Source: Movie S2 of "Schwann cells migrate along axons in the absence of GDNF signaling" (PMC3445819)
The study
The authors ask whether signalling by the growth factor GDNF plays a role in the migration of Schwann cells along growing axons. They culture superior cervical ganglia (SCG) from mouse embryos (E15.5 to E18.5) on a three-dimensional rat-tail collagen matrix, with nerve growth factor (NGF) added to support axon growth, and film them by time-lapse.

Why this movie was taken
It shows an explant given PP2, an inhibitor of Src-family and Ret kinases (both linked to GDNF signalling), on day in vitro 0, the day of explantation. A separate movie shows the control. This is a single-panel, greyscale transmitted-light view without fluorescent markers; the explant is the dark mass at upper left, with collagen around it. Imaging began on day in vitro 1, one frame every 30 min; 80 frames, so about 40 h. No clock is printed. Scale bar 100 µm.

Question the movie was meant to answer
With PP2 present from the start of culture, what do axons and Schwann cells do in the area around the explant?

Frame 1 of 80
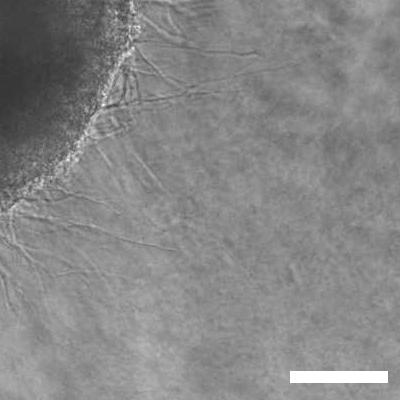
The explant is a sympathetic ganglion: its neurons survive and extend axons in response to NGF, acting mainly through TrkA, and its Schwann cells normally leave later, crawling out along those axons as elongated, spindle-shaped cells. The axons thus serve as the track, and migration depends on adhesion and cytoskeletal turnover in the Schwann cells. GDNF binds GFRα1 and can signal through Ret or, in cells lacking Ret, through NCAM and the Src-family kinase Fyn. PP2 should block both routes, but because Src-family kinases also act in growth cones and at matrix adhesions, a migration defect alone would not single out GDNF.

About a day after explantation, with PP2 present throughout, the neurons have already begun growing axons. Thin processes fan from the ganglion's edge into the collagen, the longest reaching roughly 170–180 µm, and some converge or cross as if starting to bundle. Initial outgrowth therefore does not require the PP2-sensitive kinases to be fully active. No clear spindle-shaped cell bodies sit on the distal axons; short, thicker struts beside the edge could be neurites or the first Schwann cell processes, which cannot be separated without markers. This may simply be too early for emigration, so the following hours are the test.

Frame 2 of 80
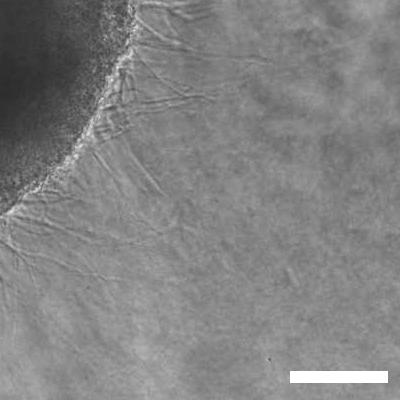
The axons are still growing and the Schwann cells have not visibly left the ganglion, though half an hour is too short to judge either. The clearest candidate for growth is a long axon near the top of the fan, whose visible tip lies roughly 15 µm farther out. That would fit a growth cone adding membrane and microtubules at about 30 µm/h, a plausible pace for NGF-supported sympathetic axons. The estimate is tentative because the focal plane has shifted slightly: other fibres fade or sharpen along their whole length, so the apparent loss of the longest axon tip is not evidence of retraction.

The straight oblique fibres farther down the edge keep almost the same reach, so they are either pausing or growing out of focus. The short struts beside the ganglion persist with little net advance, and no spindle-shaped cell body has moved onto the distal axons. This does not yet distinguish a PP2 effect from normal early timing.

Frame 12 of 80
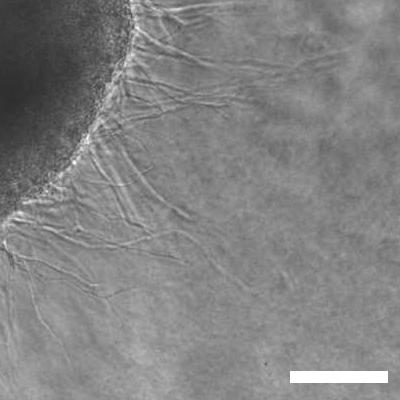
The sympathetic neurons keep lengthening their axons in PP2, so growth cones can still drive sustained advance, probably through NGF–TrkA signalling to actin and microtubules. The pace is modest: the clearest upper axon gains about 20 µm over the first 1.5 h, until it reaches a faint outer fibre, and the oblique axons, which had seemed static, gain about 30–40 µm over the 5 h. Sustained growth is therefore nearer 6–15 µm/h than the half-hour burst of 30 µm/h. One oblique axon develops a bend near its end.

The long curved axon from the lower edge looks like a fast grower but is not: most of its course is visible within half an hour, as it comes into focus, and it then hardly lengthens. Part of the upper fan's outer reach was likewise already faintly present. A lower axon beneath the curved one advances early and then stalls, so growth is intermittent.

A thin new axon curves across both oblique axons, and elsewhere fibres run together, suggesting early fasciculation, although sharper focus may add to their apparent thickness. No distinct spindle-shaped Schwann cell body rides these longer tracks. The axonal substrate is therefore available without visible emigration, which fits inhibited migration but could still be normal delay.

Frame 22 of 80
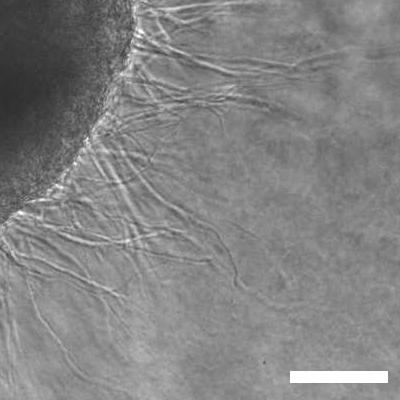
The neurons are still extending axons and filling in the network, but growth cones in PP2 now also change course and give up some attempts. The longest oblique axon first runs straight outward, adding about 70 µm in 2 h. About an hour later a steep process leaves it, bending sharply onto or across the distal course of the curved axon, and by about 9.5 h the original straight tip is gone, probably retracted. This would fit a neuron keeping the branch that touched another axon. A side process from the middle bundle behaves similarly: it reaches about 50 µm, shrinks almost to its base within an hour, then regrows at a steeper angle. The middle bundle itself reaches roughly 40 µm farther and several lower axons gain about 25–30 µm. Upper fibres can now be traced to the edge of view, so their full growth cannot be measured.

New fine neurites cross the gaps, and the proximal tracks look thicker. That probably reflects later axons joining earlier ones, though Schwann cell processes could contribute.

About 10.5 h into filming, no spindle-shaped cell body is clearly moving along the axons. Growth cones that extend, withdraw and turn make general toxicity a less likely reason, but delayed emigration remains possible.

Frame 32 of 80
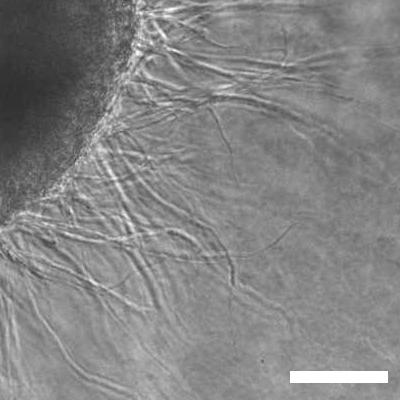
The neurons are still lengthening and bundling their axons in PP2, but individual growth cones advance in bouts. A lower axon nearly pauses where it meets the curved axon, then crosses it and the oblique axon into open collagen, adding about 60 µm in roughly an hour before slowing to about 8 µm/h. The pause may be growth-cone contact with the other fibre, though growth through the focal plane could exaggerate the burst. The side fibre from the middle bundle advances about 20 µm, stalls for some 3 h, then adds about 35 µm in the last hour.

Just beyond the oblique axon's sharp bend, a fine hooked process turns sideways for about 3 h and then disappears, probably an exploratory branch that was withdrawn. The oblique axon thickens up to the bend, and a continuous fibre now follows the earlier distal course beyond it. This supports later axons following a pioneer, so axon–axon adhesion probably remains functional. The middle bundle reaches at least 50 µm farther.

About 15.5 h into filming, no spindle-shaped Schwann cell body can be followed along these tracks. In the untreated control a rounded, cell-like body already stands out on a bundle at this stage, so such bodies can be seen at this magnification. Too little axon is now an unlikely explanation; inhibited or delayed emigration both still fit, and thin Schwann processes hidden within thickened bundles cannot be excluded.

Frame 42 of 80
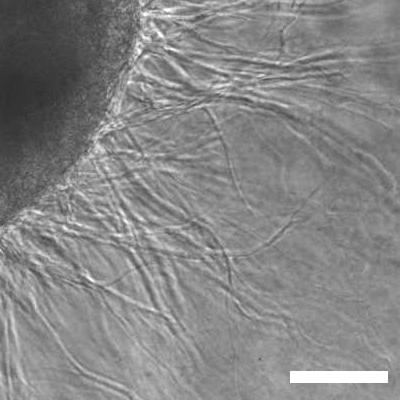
The axons are now both extending and reorganising into cables, so growth cones and axon–axon adhesion still work in PP2. Leading fibres of the middle bundle curve out to the edge of view within the first 1–2 h, so their later growth cannot be measured, while the side fibre gains roughly 30 µm. The lower axon that had crossed into open collagen advances early, then slows as a second contour appears alongside it, probably a follower axon on the pioneer.

Near the ganglion, a short, blunt-ended process beneath the middle bundle is replaced about halfway through by a straight, continuous strand running into that bundle. This fits a neurite reaching and zippering onto its neighbours. A lower axon similarly meets the inner oblique bundle and becomes aligned with it. The outer oblique bundle keeps its steep distal segment, but a straighter strand now runs past the segment's end along the old outer course, probably followers taking the more direct route, so the segment joins it as a branch. Near the top of the fan, a neurite leaves one bundle and grows across to the next, adding a cross-link.

At about 20.5 h of filming, still no spindle-shaped Schwann cell body is visible on these thickening tracks. The prolonged absence strengthens the case for impaired emigration, although slender cells could be hidden within bundles.

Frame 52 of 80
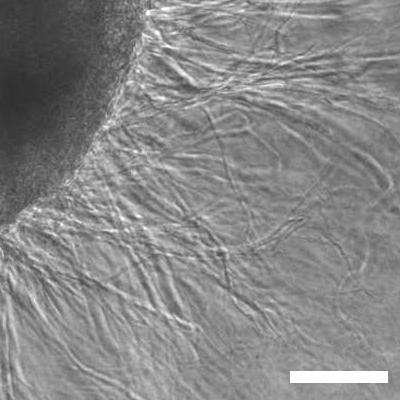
The axons are joining separate tracks into a network in PP2, so growth-cone contact and axon–axon adhesion remain effective. The side fibre from the middle bundle grows another 30 µm or so and meets the lower curved bundle about 3–4 h in. A neurite between them advances roughly 20 µm in the first hour, then stops as it reaches a looping axon; these pauses suggest that contact changes growth-cone behaviour.

Follower axons probably account for the extra strands along the curved bundle. Farther out, axons now bend sharply in collagen that looked almost empty, some turning partly back toward the ganglion, so their outward direction is not fixed. The oblique bundle's crossing shifts about 4–5 µm toward the ganglion, but a passive speck in open collagen moves almost as far. The network and gel are therefore moving in together, perhaps pulled by the axons, and this crossing is not tightening on its own. A dark knot forms at the crossing about 2.5 h in; it could be overlapping fibres or a small cell, but it does not migrate, and similar stationary knots form at axon junctions in the untreated control.

At about 25.5 h of filming, still no spindle-shaped Schwann cell can be followed along these connected tracks, although slender cells could be hidden within the bundles.

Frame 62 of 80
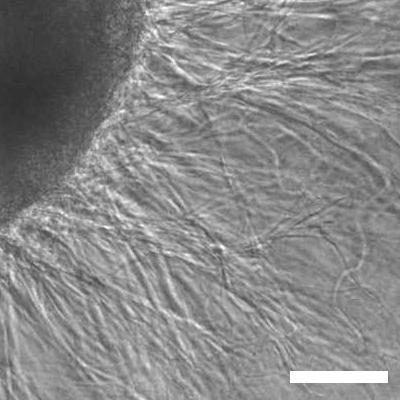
The neurons are consolidating their network in PP2, with followers probably thickening routes laid by pioneers. The outer end of the middle bundle now continues more distinctly into its distal S-shaped course, which was faint and broken before, though sharper focus may contribute. Growth cones still advance: a lower axon that had ended beside the ganglion's oblique fan reaches about 45 µm farther, and a fine process extends some 20 µm past the looping axon where the neurite had stopped, so contact may not have halted growth permanently.

The curved bundle draws into straighter strands, and a denser junction forms where the side fibre meets it, with new branches fanning outward from there. This fits zippering, which in olfactory axons is driven by adhesion between shafts and opposed by their tension (PMC5478281). The side fibre partly fades, more likely through defocus than retraction. Near the ganglion, the coarser, beaded texture could be crossing neurites or crowded cells at the margin.

At about 30.5 h of filming, the dark knot and a small granular patch beside the distal curved bundle do not move outward, and no spindle-shaped Schwann cell can be followed. In the untreated control at about this time, a compact cell-like body travels outward along an axon strand at about 25–30 µm/h. Continued axon growth without such movement favours impaired emigration, but not specifically loss of GDNF signalling.

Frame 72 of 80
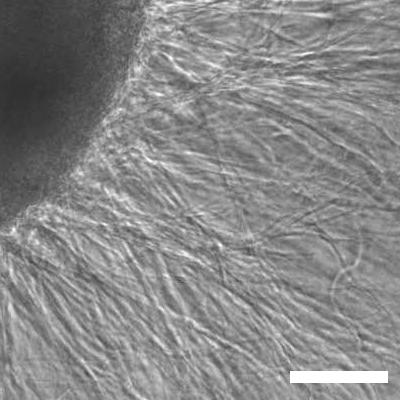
The neurons are still lengthening axons and packing the outer collagen with them in PP2, so growth cones remain active late in the culture. A lower oblique axon extends roughly 30–40 µm beyond its earlier visible end, about 6–8 µm/h, and more near-parallel fibres occupy the collagen around it, probably followers on established routes.

The outward branches from the junction of side fibre and curved bundle, which had ended in open collagen, now run into a continuous transverse strand. It emerges within 1–2 h, fitting contact and alignment with another axon. The oblique crossing drifts a further 3–4 µm toward the ganglion, and nearly all the outer network moves inward at a similar slow pace, about 0.6 µm/h, while the side nearest the ganglion moves less. That suggests the outgrowth is being drawn in as a whole, probably by axonal traction on the gel. The middle bundle's connection to the S-shaped fibre fades, more likely through defocus than breakage.

A rounded contour, about 25 µm across, becomes clearer near the ganglion; it could be looped neurites or a cell. It does not advance outward, nor do the dark knot and the granular patch. At about 35.5 h of filming, no Schwann cell can be followed along the axons, further supporting impaired emigration.

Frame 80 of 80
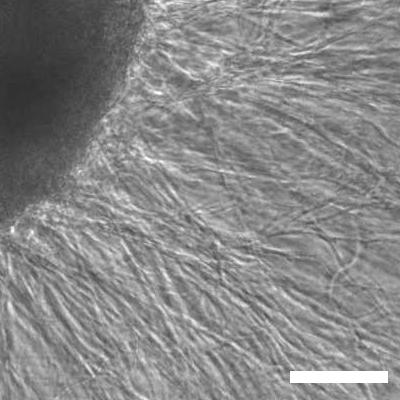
The neurons are still adding to an already dense axon network in PP2, so adhesion and growth persist to the end, though rearrangement over these 4 h is modest. One branch fanning out from the junction on the curved bundle now continues as a distinct strand past the S-shaped fibre into outer collagen, probably by extension or a follower axon, though focus may contribute. The dark knot loses contrast but stays at its crossing without any cell leaving it, which makes overlapping neurites more likely than a Schwann cell. The rounded contour near the ganglion persists in place, so it could still be looped neurites or a stationary cell.

After about 39.5 h of filming, no spindle-shaped Schwann cell has been followed outward. In the untreated control, filmed from the same day, compact cell-like bodies have travelled along the axons and granular bodies lie among the bundles by now, so normal timing no longer explains their absence here. PP2 therefore leaves axon extension and bundling working while emigration seems impaired. Slender cells hidden within bundles remain possible. Because Src-family kinases also serve matrix adhesion and other receptors, loss of GDNF signalling through Ret or NCAM–Fyn is only one explanation.

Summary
The ganglion's sympathetic neurons extend axons into collagen with NGF support, and in this kind of culture a wave of S100-positive Schwann cells then follows along them (PMC3241675). In PP2, axons have already fanned out when filming starts, the longest reaching about 170–180 µm. Over the first 5.5 h, axons that stay in focus advance at roughly 6–15 µm/h, and some apparently faster growth is only fibres coming into focus. From about 5 to 20 h, growth cones move in bouts: some add 60–70 µm in 1–2 h, some stall where they meet another fibre, and some processes are withdrawn and regrown in a new direction, while later axons probably follow pioneers. From about 20 to 30 h, separate tracks join into cables and junctions and some outer axons turn back toward the ganglion. The outer network, with a passive speck in the gel, creeps inward. By 39.5 h, dense, partly aligned axons fill most of the collagen in view. No spindle-shaped Schwann cell can be followed outward at any stage, so the substrate expands without visible emigration.

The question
With PP2 present from explantation, axons grow, branch out across the collagen and bundle extensively, whereas no Schwann cell visibly migrates along them. Frames 1, 12 and 42 show the outgrowth; frames 42, 62 and 80 show abundant tracks without an identifiable migrating cell. The control filmed from the same day differs: a rounded, cell-like body stands out on a bundle at about 15.5 h, and from about 29 h a compact body travels outward along a strand at about 25–30 µm/h. Such bodies are therefore visible at this magnification, and normal delay is an unlikely reason for their absence. In the film with PP2 added on day 3, granular cells on axons in the area examined stay nearly in place over 5 h, while in its control such cells shift along axons, which points to reduced motility. These are single explants, and slender cells could hide in bundles near the ganglion. PP2's breadth prevents assigning the effect to GDNF signalling; blocking ErbB receptors from day 0 also leaves bare axons in this assay (PMC3241675).

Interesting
First, axons form cables without visible Schwann cells (frames 42–80). Axon–axon adhesion may suffice for bundling, as zippering between olfactory axon shafts does (PMC5478281); I am moderately sure, since hidden glia are possible. Staining for S100 or Sox10 with βIII-tubulin, or removing Schwann cells genetically, would test this.

Second, growth cones withdraw and redirect (frames 16–22), and some outer axons loop or turn back, including the S-shaped fibre (frames 62 and 80). Src-family inhibition might weaken directional persistence, but contact or collagen structure could do the same. The turning is clear, its cause uncertain. Tracking growth cones in control, PP2 and inactive PP3, then with Fyn or Ret loss, would help.

Third, the outer axon network and a speck in the collagen move toward the ganglion together at about 0.6 µm/h, while the field beside the ganglion hardly follows (frames 42–80). Axonal traction on the gel could explain this, and the control's outer field also moves inward, so PP2 is not its cause. Confidence is moderate: stage drift should move everything equally, but only one speck could be followed. Beads in the gel, with laser-cutting of the axons, would test it.

